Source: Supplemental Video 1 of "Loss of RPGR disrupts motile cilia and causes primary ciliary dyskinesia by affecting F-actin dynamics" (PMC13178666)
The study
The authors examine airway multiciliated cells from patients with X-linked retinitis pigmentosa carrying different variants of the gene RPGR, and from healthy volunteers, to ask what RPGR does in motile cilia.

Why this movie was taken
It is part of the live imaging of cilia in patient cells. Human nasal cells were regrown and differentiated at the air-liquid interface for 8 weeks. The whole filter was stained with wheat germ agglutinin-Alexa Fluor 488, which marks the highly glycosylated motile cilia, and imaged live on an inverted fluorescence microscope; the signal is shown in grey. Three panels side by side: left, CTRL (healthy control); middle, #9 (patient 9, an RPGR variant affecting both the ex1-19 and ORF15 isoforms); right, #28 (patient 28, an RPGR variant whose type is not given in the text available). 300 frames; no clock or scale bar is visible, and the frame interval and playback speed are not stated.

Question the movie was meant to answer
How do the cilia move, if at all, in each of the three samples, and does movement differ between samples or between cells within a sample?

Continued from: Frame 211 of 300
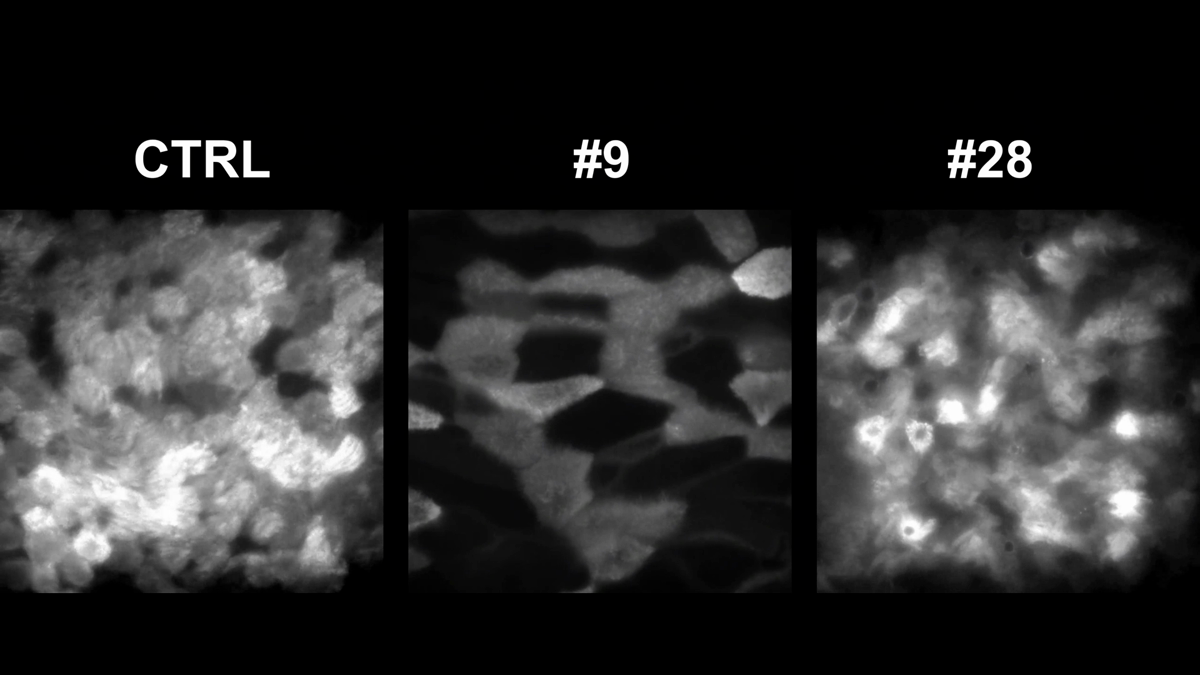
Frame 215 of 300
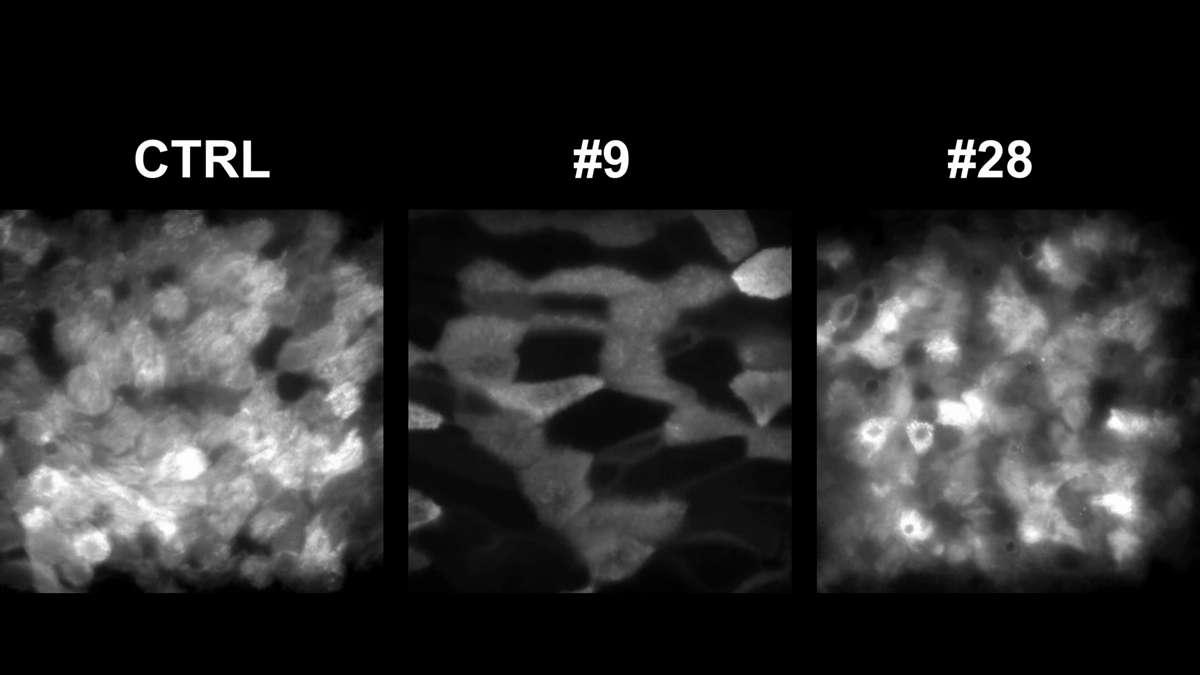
The control's cilia draw in from a spread state more gradually than they splayed before it. The brightest tuft, at first fused with the cilia of the adjoining cell, narrows, pulls free and rounds into a compact cap over about three recorded steps, whereas the preceding splay took roughly one. The recorded steps are not all equally long, but the draw-in still takes about two and a half times as long as the splay. That asymmetry could reflect different speeds in the two halves of a dynein-driven stroke, but one cycle cannot show which half is the effective one. As the cap forms, the adjoining cell's streaks again gather, a second coincidence that two unequal rates can produce over a short stretch. A dimmer cell also rounds up, while the ring-like cap brightens and leans to one side.

In patient 28, the central pair closes stepwise into one bar, and the edge tuft that had just rounded up stretches out again. Two ring-like cells remain still; the third draws in its spray of cilia.

Patient 9's surface shows no movement.

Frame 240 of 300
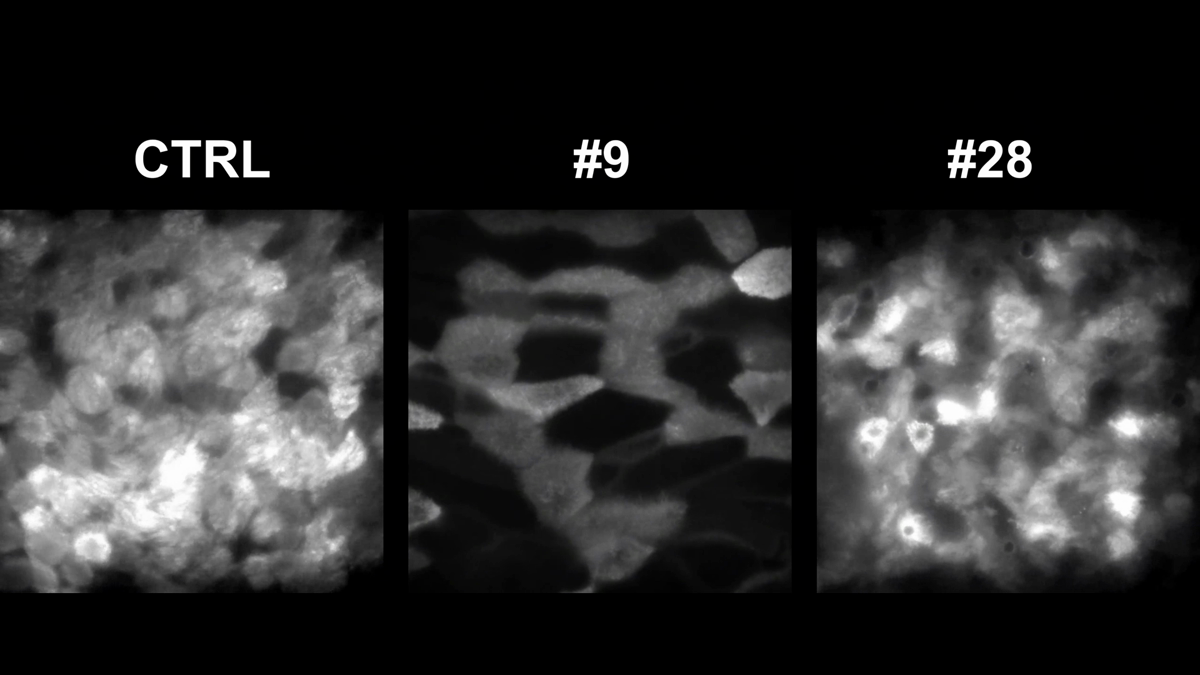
The control's neighbouring pair keeps cycling at two different rates. The brightest tuft forms a cap, loosens into a hook and stretches into the adjoining cell about four times, roughly every six and a half recorded frames. That cell gathers its cilia about every four and a half, so it is drawn to a point at one rounding of its neighbour but broadly splayed at a later one. Steady but unequal rates favour independent beating over coupling, though the cilia may still deflect each other where they touch. A dimmer rounded tuft draws aside, exposing a dark crescent at its border, then covers it again, probably as its axonemes bend away and return. The ring-like cap keeps its rim, with cilia leaning out at times.

In patient 28, the central pair parts and rejoins more than once, ending parted, and the edge tuft narrows and refills about every seven frames. The pair's cycle is about ten frames long, slower than both control neighbours. Two ring-like cells hold their outlines, while the third changes the direction of its cilia.

Patient 9's apical surfaces, fringes included, remain motionless.

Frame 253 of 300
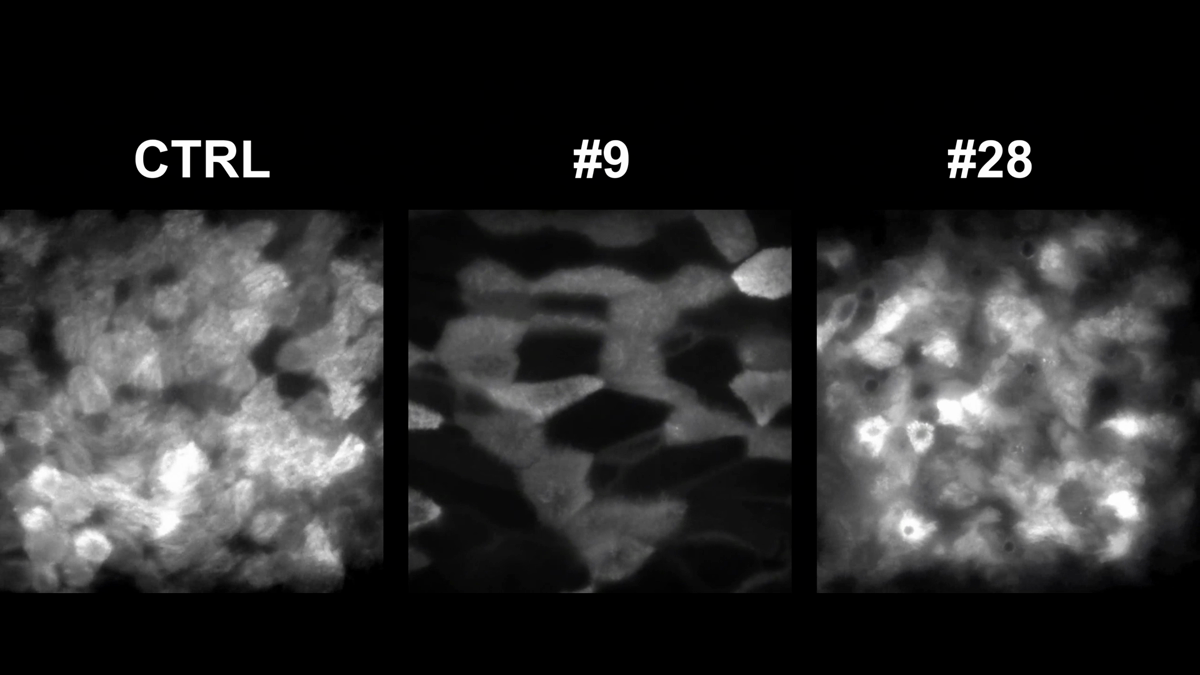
The control's brighter neighbouring pair slips in phase. The brightest tuft rounds into a cap about three times, while the adjoining cell gathers its cilia to a point about four times. At first the cap forms while the neighbour's cilia are still spread and they gather shortly afterwards; by the end, cap and point coincide. A lag that shrinks this way is what two steady beaters of different rate produce, so it does not indicate metachronal coupling. The ring-like cap brightens along one rim and puts out a short spur; its cilia may bend weakly, or be pushed by neighbours.

In patient 28, the central pair joins, parts and rejoins, and the edge tuft twice draws to a point between compact states. Bending continues, again with the edge tuft ahead of the slower pair. Two ring-like cells hold their outlines, while the third keeps moving its cilia.

Patient 9's surface remains motionless.

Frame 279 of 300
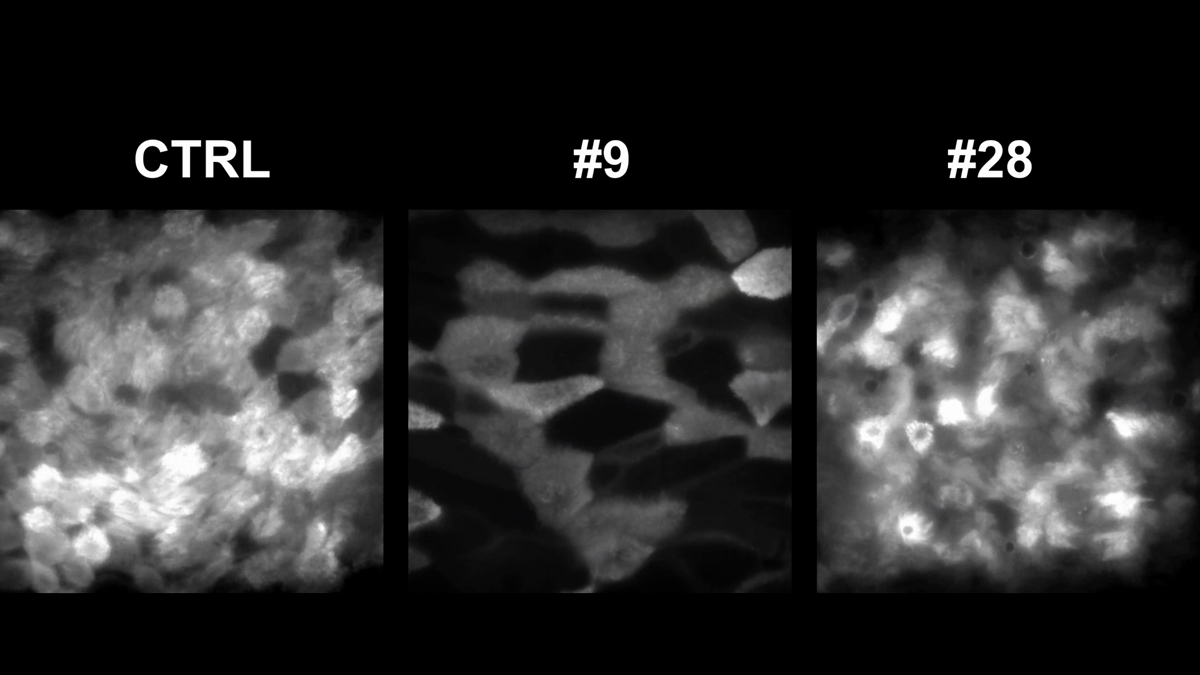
The control's neighbouring tufts run through about four and six cycles respectively, so no fixed phase is kept between them. The brightest tuft goes repeatedly from cap to hook to frayed extension, while the cilia of the adjoining cell alternate between long streaks and a gathered point throughout, at their own faster rate. This supports independent beating and leaves little need for intermittent coupling. In the bright carpet nearby, two cells in turn show a dark-centred rosette, probably cilia briefly splayed outward from the cell's middle or seen near upright.

In patient 28, the central pair parts, rejoins and parts again, one arm ending drawn out lengthwise, while two tufts near the edge go from compact to frayed spreads. Dynein-driven bending therefore persists, with the pair completing under three cycles in the time the control tuft takes for four. Two ring-like cells keep their outlines; the third does not, its cilia fanning out in changing directions.

Patient 9's surface, fringes included, remains motionless.

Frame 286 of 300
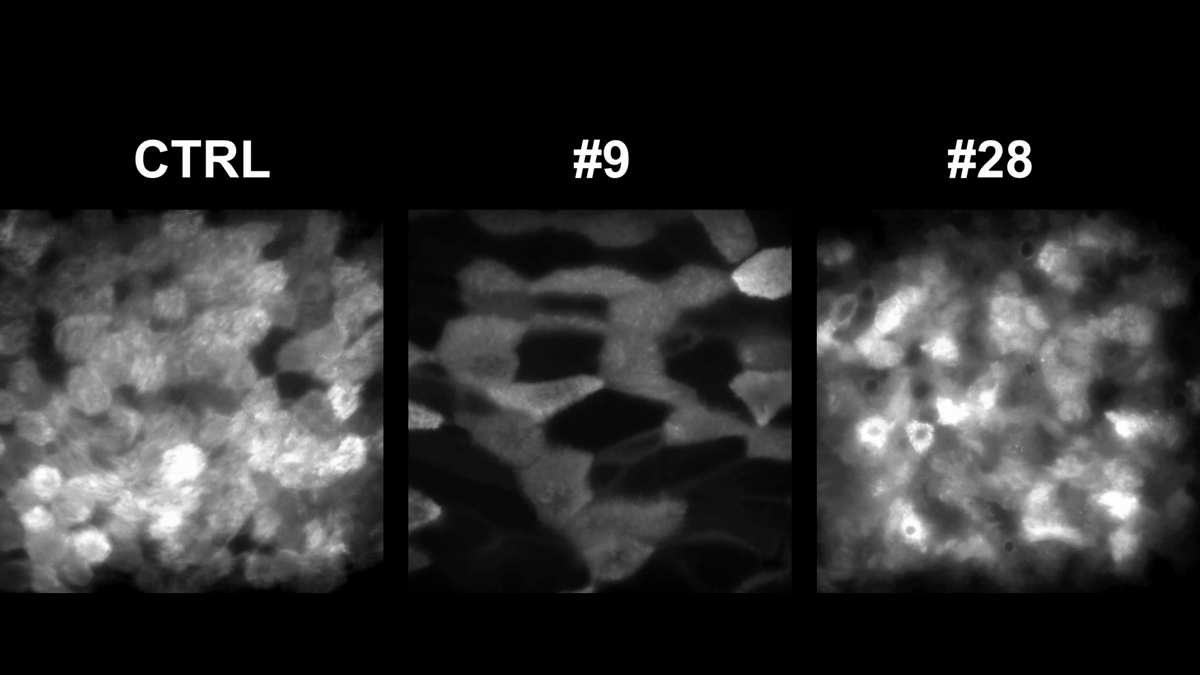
The control's cilia complete about one cycle or more, depending on the cell. The brightest tuft becomes a cap while the cilia of the adjoining cell gather to a point, splays into long streaks, then rounds up again after about six and a half recorded frames. The adjoining cell has regathered earlier, after about four and a half, so the two are already out of step by the end. Their agreement at the start is the kind of passing coincidence that unequal rates produce about once every fifteen frames, not a sign of coupling. A dimmer rounded tuft covers the dark crescent at its border, exposes it and covers it again, while a tuft beside a weakly labelled gap sharpens to a bright edge and relaxes.

In patient 28, the central pair joins into one bar and starts to part again, while the edge tuft rounds up and spreads. The pair completes less than one of its longer cycles. Two ring-like cells hold their outlines, and the third swings its cilia to one side.

Patient 9's surface remains motionless.

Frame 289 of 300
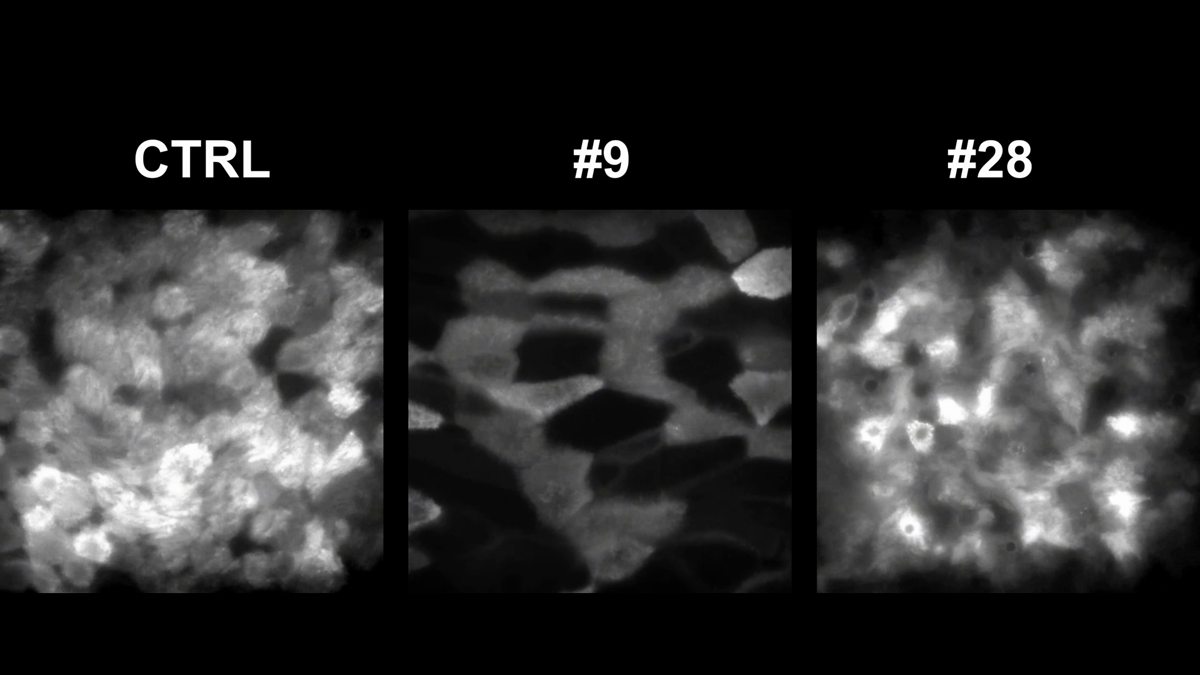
The control's cilia go from gathered to splayed. The brightest tuft stays a cap for about one recorded step, then frays at its rim and opens into a hook that runs into the cilia of the adjoining cell. Those cilia are still partly gathered while the cap holds, then sweep into long, roughly parallel streaks as it opens. The pair spreads together in this part of a cycle, but since the two run at different rates this overlap needs no coupling.

In patient 28, dimmer cells also bend their cilia: a broad rounded patch becomes triangular, and the label next to it draws out into a long taper, mostly over the last two steps. Motility is therefore not confined to the bright tufts I have mostly followed. The central pair parts, one arm drawing out lengthwise, and the edge tuft becomes more compact. Two ring-like cells hold their outlines, while the third draws in a long spray of cilia on one side.

Patient 9's surface remains motionless, so whether its fringes are immotile cilia or microvilli is still open.

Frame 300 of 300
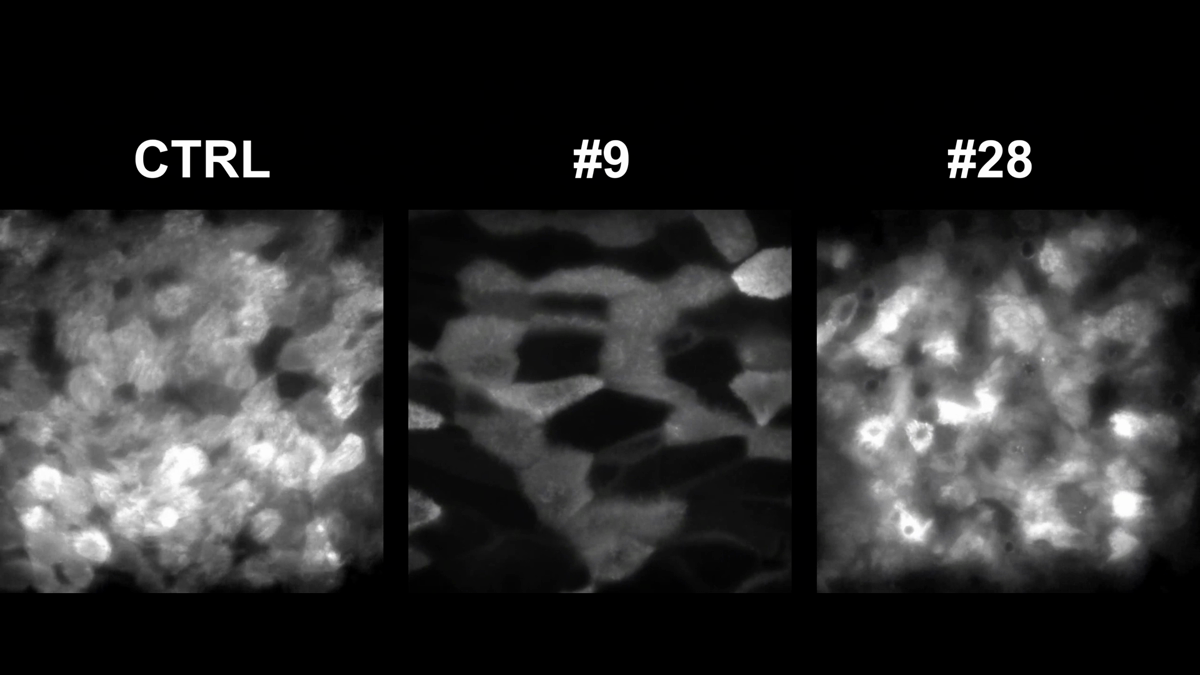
The control's cilia complete one to two more cycles as the movie ends. The brightest tuft rounds into a cap, stretches into the cilia of the adjoining cell, then rounds up again about seven recorded frames later. The neighbour's cilia are still broadly streaked at the first cap but gathered to a point near the second, again because the two beat at different rates. A dimmer cell uncovers the dark crescent at its border and covers it again.

Patient 28's cilia also keep bending: the central pair joins into one bar and begins to open again, and the triangular patch and its taper round up. One ring-like cell spreads long sprays of cilia from around its fixed dark centre, giving it a broad, angular outline, so it is a multiciliated cell with motile cilia. The other two stay nearly still.

Patient 9's surface never visibly moves. The movie therefore shows beating in the control, beating that is slower on average in patient 28 if the panels share a recording rate, and none in this field of patient 9. Patient 9's labelled cells carry fine fringes that are probably short or upright immotile cilia, but microvilli are not excluded.

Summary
Multiciliated cells move mucus with many cilia, whose axonemal dyneins slide microtubule doublets to bend them. RPGR is known from other work to sit at the transition zone of airway cilia (PMC10968961). Wheat germ agglutinin labels live airway cilia (PMC7468155), but can also label microvilli and mucins.

From frame 1, the control carries a dense streaked carpet, patient 28 has patchy tufts, and patient 9 mixes broad, nearly unlabelled cells with labelled cells bearing fine, hair-like fringes. Control and patient 28 cilia bend throughout. The control repeats about every 4.8 recorded frames on average, patient 28 about every 9. Rates also differ between cells: in one control pair, the brightest tuft cycles every 6.4 frames and its neighbour every 4.5, so they drift in and out of phase; in patient 28, the central pair cycles every 9.8 and a tuft near the edge every 6.9. Two of patient 28's ring-like cells barely move, but the third sweeps resolvable cilia around a fixed dark centre. Patient 9's surface, fringes included, keeps the same pattern from frame 1 to 300.

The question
The movie largely answers the question. Cilia beat in the control, beat more slowly on average in patient 28, and show no visible movement in this field of patient 9. Movement also differs between cells within the control and patient 28. The slower beat assumes that the panels share a recording rate. Images change smoothly through each cycle, so aliasing is unlikely, but absolute frequency cannot be given.

Patient 9's fringes are probably short or upright immotile cilia, though microvilli are not excluded. In the paper's second movie, nasal RPGR-knockout cells are also nearly still, while one bronchial knockout culture keeps beating widely, so loss of RPGR need not stop every cell. One field per person, and an unstated variant type for patient 28, prevent a general link between RPGR variant and motility.

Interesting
1. Patient 9's cells look broader and more angular than the control's, with strongly and weakly labelled cells side by side (all frames). If magnification matches, the culture may be poorly differentiated or squamous-like, so stillness need not mean motor failure; the fringes argue that some cells did ciliate. The shape difference is clear, the cause a guess. Staining for acetylated tubulin, FOXJ1, basal bodies and squamous keratins, in repeat cultures, would test this.

2. Patient 28's average beat is about half as fast as the control's, yet its edge tuft nearly matches the slower control cells. The variant may therefore slow cells unequally, or the difference may be donor or culture variation. In one family with an RPGR variant, others found near-normal beat frequency, with disorganised, stiff and immotile cilia in two members (PMC10968961). Confidence in the relative difference is fairly high, in its cause low. Timed high-speed imaging of several fields and donors would help.

3. The control's neighbouring pair touches yet keeps two separate rates throughout, so contact and shared fluid do not lock these cells together here. Confidence is fairly high for this pair only. Mapping rate and phase across the culture, and raising fluid viscosity, would show whether coupling appears elsewhere.

